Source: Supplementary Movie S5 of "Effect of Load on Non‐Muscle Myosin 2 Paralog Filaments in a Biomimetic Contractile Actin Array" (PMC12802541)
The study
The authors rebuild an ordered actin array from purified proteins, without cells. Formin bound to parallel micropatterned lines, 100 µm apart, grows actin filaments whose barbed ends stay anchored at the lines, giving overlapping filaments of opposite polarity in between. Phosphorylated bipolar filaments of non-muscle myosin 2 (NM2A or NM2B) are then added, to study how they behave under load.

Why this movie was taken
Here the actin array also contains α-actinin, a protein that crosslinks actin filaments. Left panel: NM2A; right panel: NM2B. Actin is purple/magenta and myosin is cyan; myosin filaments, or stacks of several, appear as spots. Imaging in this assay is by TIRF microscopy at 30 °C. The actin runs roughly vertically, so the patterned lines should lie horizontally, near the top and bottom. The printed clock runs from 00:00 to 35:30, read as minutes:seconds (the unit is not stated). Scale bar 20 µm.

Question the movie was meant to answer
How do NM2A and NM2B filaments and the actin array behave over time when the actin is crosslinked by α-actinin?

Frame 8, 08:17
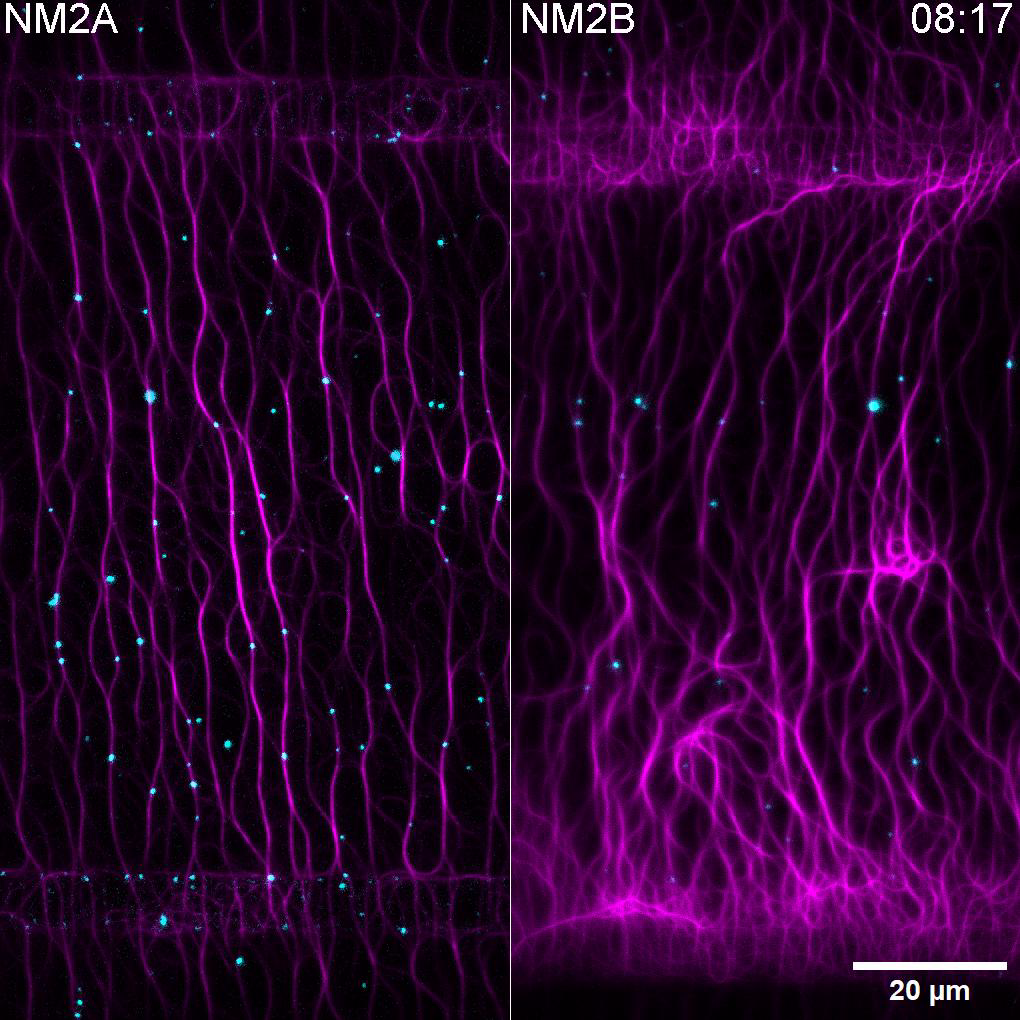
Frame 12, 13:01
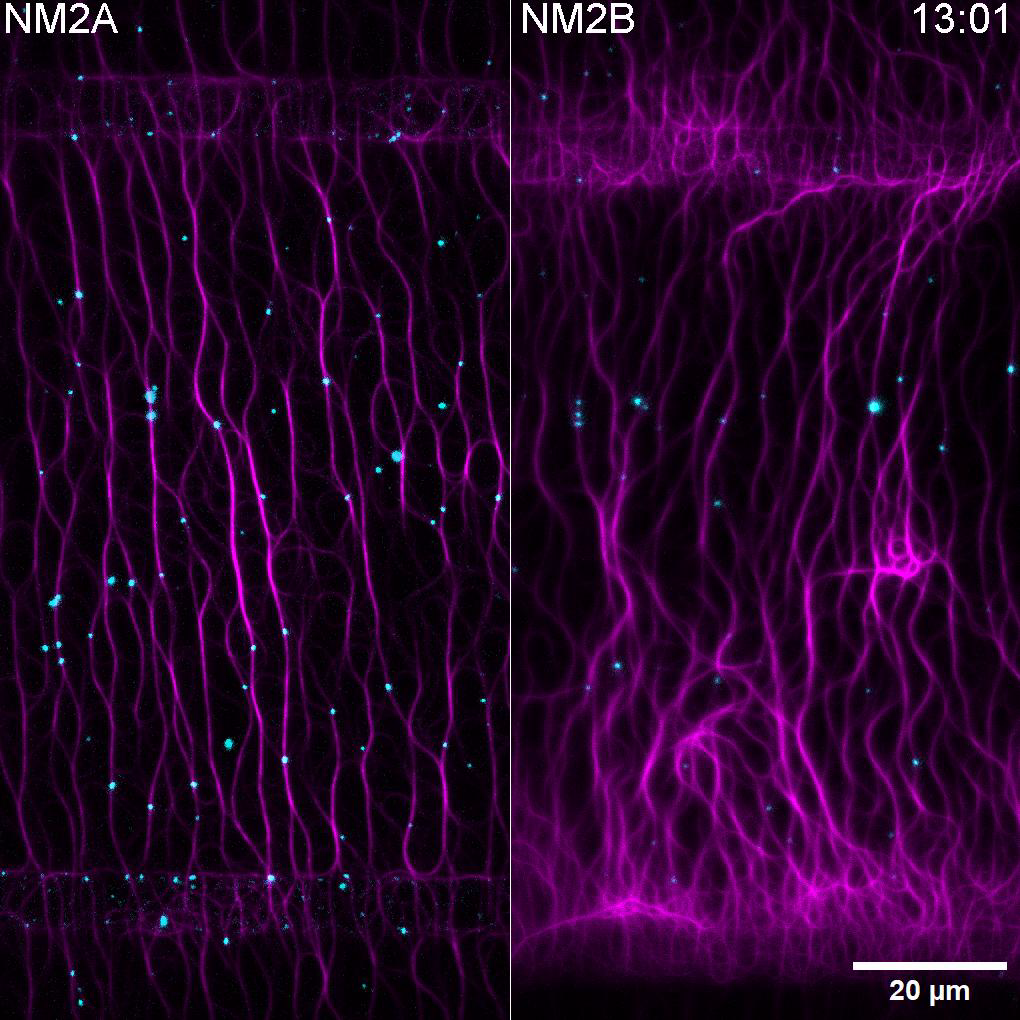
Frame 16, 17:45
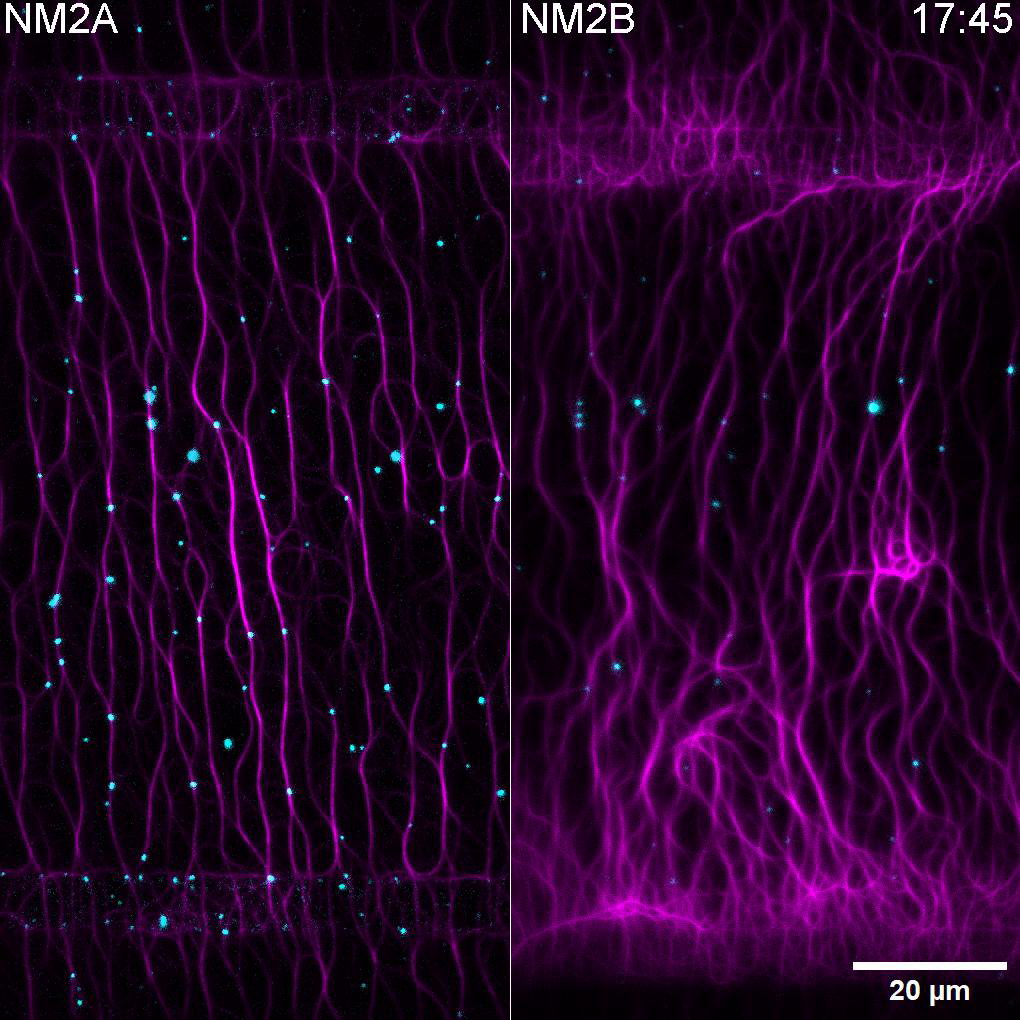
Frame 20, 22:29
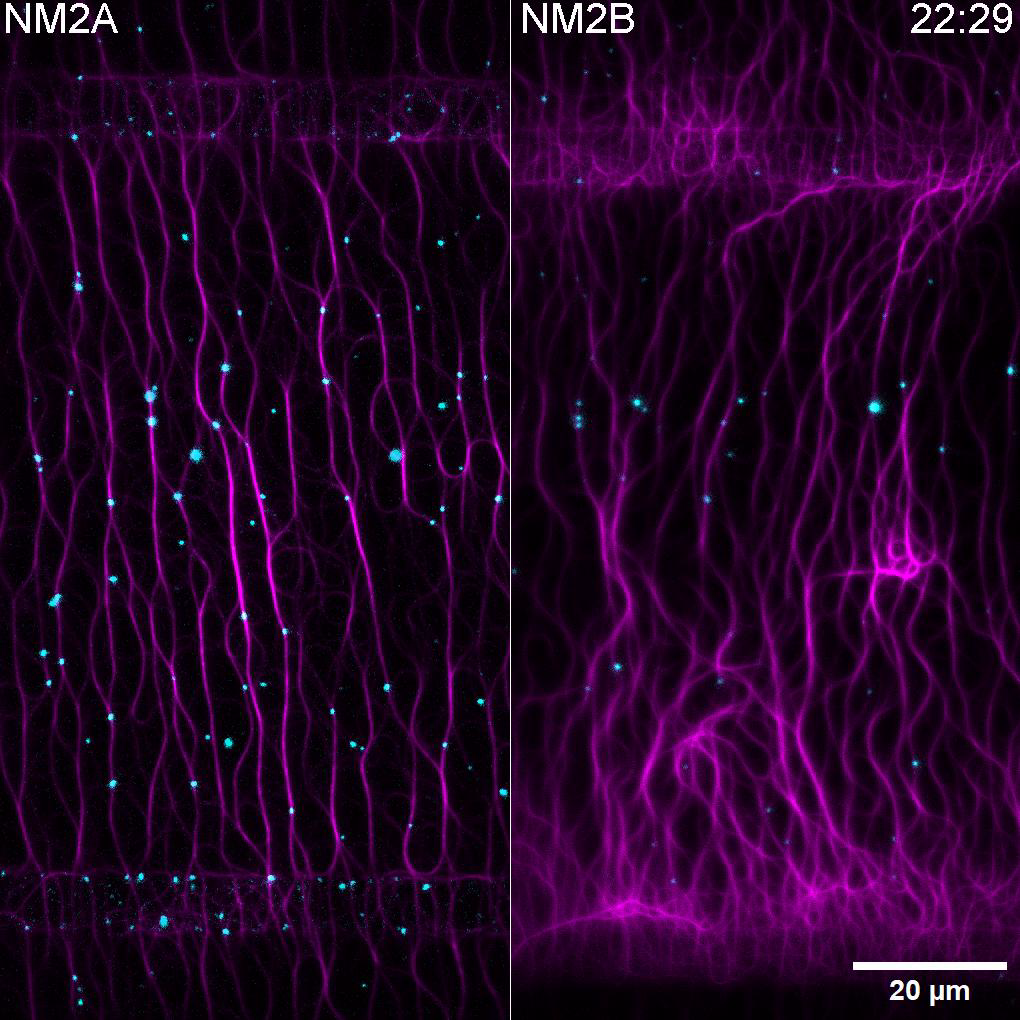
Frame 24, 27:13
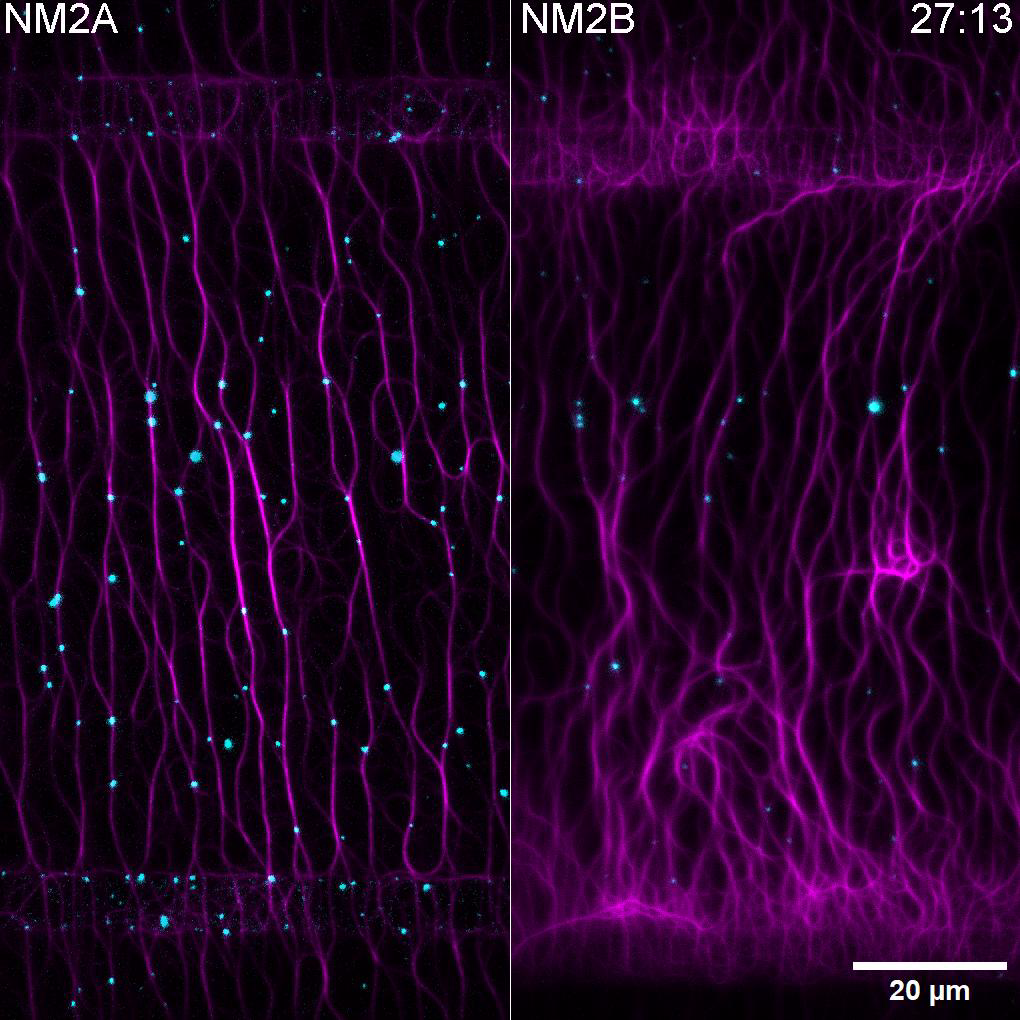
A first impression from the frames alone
NM2A walks many micrometres on α-actinin bundles without deforming them: transport uncoupled from contraction. Seen: one spot advances progressively about 18 µm from the lower half to mid-gap (frames 8-16). Another runs at about 2.6 µm per frame on a thick central bundle at the end (frames 29-31). Thick bundles keep their bends throughout. Established: in the same authors' uncrosslinked arrays NM2A strips actin to the lines. Inference: α-actinin may turn NM2A from an actin slider into a cargo-like walker. A whole bundle could act as a rigid track, with heads using only one polarity at a time, so crosslinking would block filament sliding more than motor stepping.

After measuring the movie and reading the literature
A few myosins walk far on cross-linked actin
In one movie of actin cross-linked by α-actinin, 7 of 97 tracked NM2A myosin spots ended at least 5 µm from where they began, one after an 18 µm walk, while about half stayed put and the actin showed no visible contraction.

Does NM2A still walk when α-actinin locks the actin? In this one field, a few spots do. Of 97 tracks, 7 end at least 5 µm from where they began and 51 move less than 0.5 µm. The clearest spot sits still for eight frames, then travels about 18 µm along a thin strand in nine intervals, at 28 nm/s, and stalls at mid-gap. Others cover 16 µm and 10 µm downward at overlapping times, so drift and flow are excluded. The late run on the thick bundle is 2.6 µm per frame as described, but it is two steps by a spot of uncertain identity. Directed walking is not general: short runs are no commoner than a random-sign null, and only 2 tracks have runs of eight or more steps.

The actin beneath does not visibly slide. Texture lag is zero on four paths, flow is about 0.1 µm while the motor moves 18 µm, and the one strand tested before and after passage keeps its pattern (r = 0.83). Against this, mid-strand actin there brightened by about 9-16%, and my simulation shows that a quarter to a half of the texture could move unnoticed. In uncrosslinked NM2A (Movie S3), at comparable spot density, actin collapses to the lines.

The inferred switch from actin slider to cargo-like walker is not supported. The authors report NM2A translocating to the lines without α-actinin, and NM2A in methylcellulose walks microns on immobilised single actin and sticks at junctions. Loss of track sliding is the simpler reading, but that α-actinin causes it rests on the paper's comparison, not on a test here. The paper already says that contraction is prevented and motility impaired, with about half of spots motile.

What remains is the run-and-stall pattern. The paper gives 4.8 nm/s with α-actinin and 25.3 without. Motile tracks here average 4.4 nm/s net, yet move in faster bursts. That suggests stalls explain part of the slowing. But the 12 detected runs average about 19 nm/s, only two exceed 25, thresholding biases them upward, and fewer spots move here than the paper's 52%. So slower stepping is not excluded. Matched-frame-rate tracking with and without α-actinin, and speckled actin, would decide. Neither can be run on these files. Figure 5 was read only as caption and text.

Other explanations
1. Drift or flow: rejected by simultaneous opposite motion. 
2. Diffusion, rebinding or mis-linking: not excluded for short runs (null not beaten at 3-4 steps), unlikely for the 2 longest. About 10% for those. 
3. Motor riding a minority of sliding filaments or a severed piece: not excluded, about 20%; needs speckles. 
4. α-actinin truly slows stepping (paper's reading): supported by its 4.8 versus 25.3 nm/s and by my 12 runs, which average about 19 nm/s, only 2 of 12 above 25. Quite possible, together with stalls. 
5. α-actinin creates walking: weak; the paper reports NM2A translocating to the lines without it. 
6. Fewer motors: spot density 11-12 per 1000 µm2 here against 15.7 falling to 8.3 in S3, so not obvious; stack size, activity and display scaling are uncontrolled.

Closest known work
Nearest is the source, PMC12802541 (opened): same movie, no contraction, about half of spots motile, lower speed; runs are not separated from stalls. 
PMC5829915 (opened, passages): NM2A in methylcellulose walks several µm at 133 nm/s on surface-bound single actin and sticks at actin junctions; same walk-and-stall on immobile actin, no antiparallel array or α-actinin. 
PMC11043346 (opened, passages): α-actinin networks still contract at 1:0.12; myosin suggested trapped in mixed-polarity fimbrin bundles. 
PMC3388086 (opened, passages): cites high α-actinin suppressing contraction. 
PMC9561149 (opened, passages): NM-IIA moves abnormally along arcs in caldesmon-knockout cells. 
PMC11347286 (search abstract only): crosslinkers attenuate myosin-driven flow. 
Left as new: only the run/stall description of a few spots in one field.

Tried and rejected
Actin brightness as a cause of stalls: paused 72, moving 73. General directional persistence: not above null at 3-4 steps. Direction: 9 of 12 runs toward the nearest line, 3 away including the longest; not tested further. First S3 scale (0.476 µm/px) was wrong, corrected to 0.222. S3 speeds not tracked: frames appear 2 min apart.

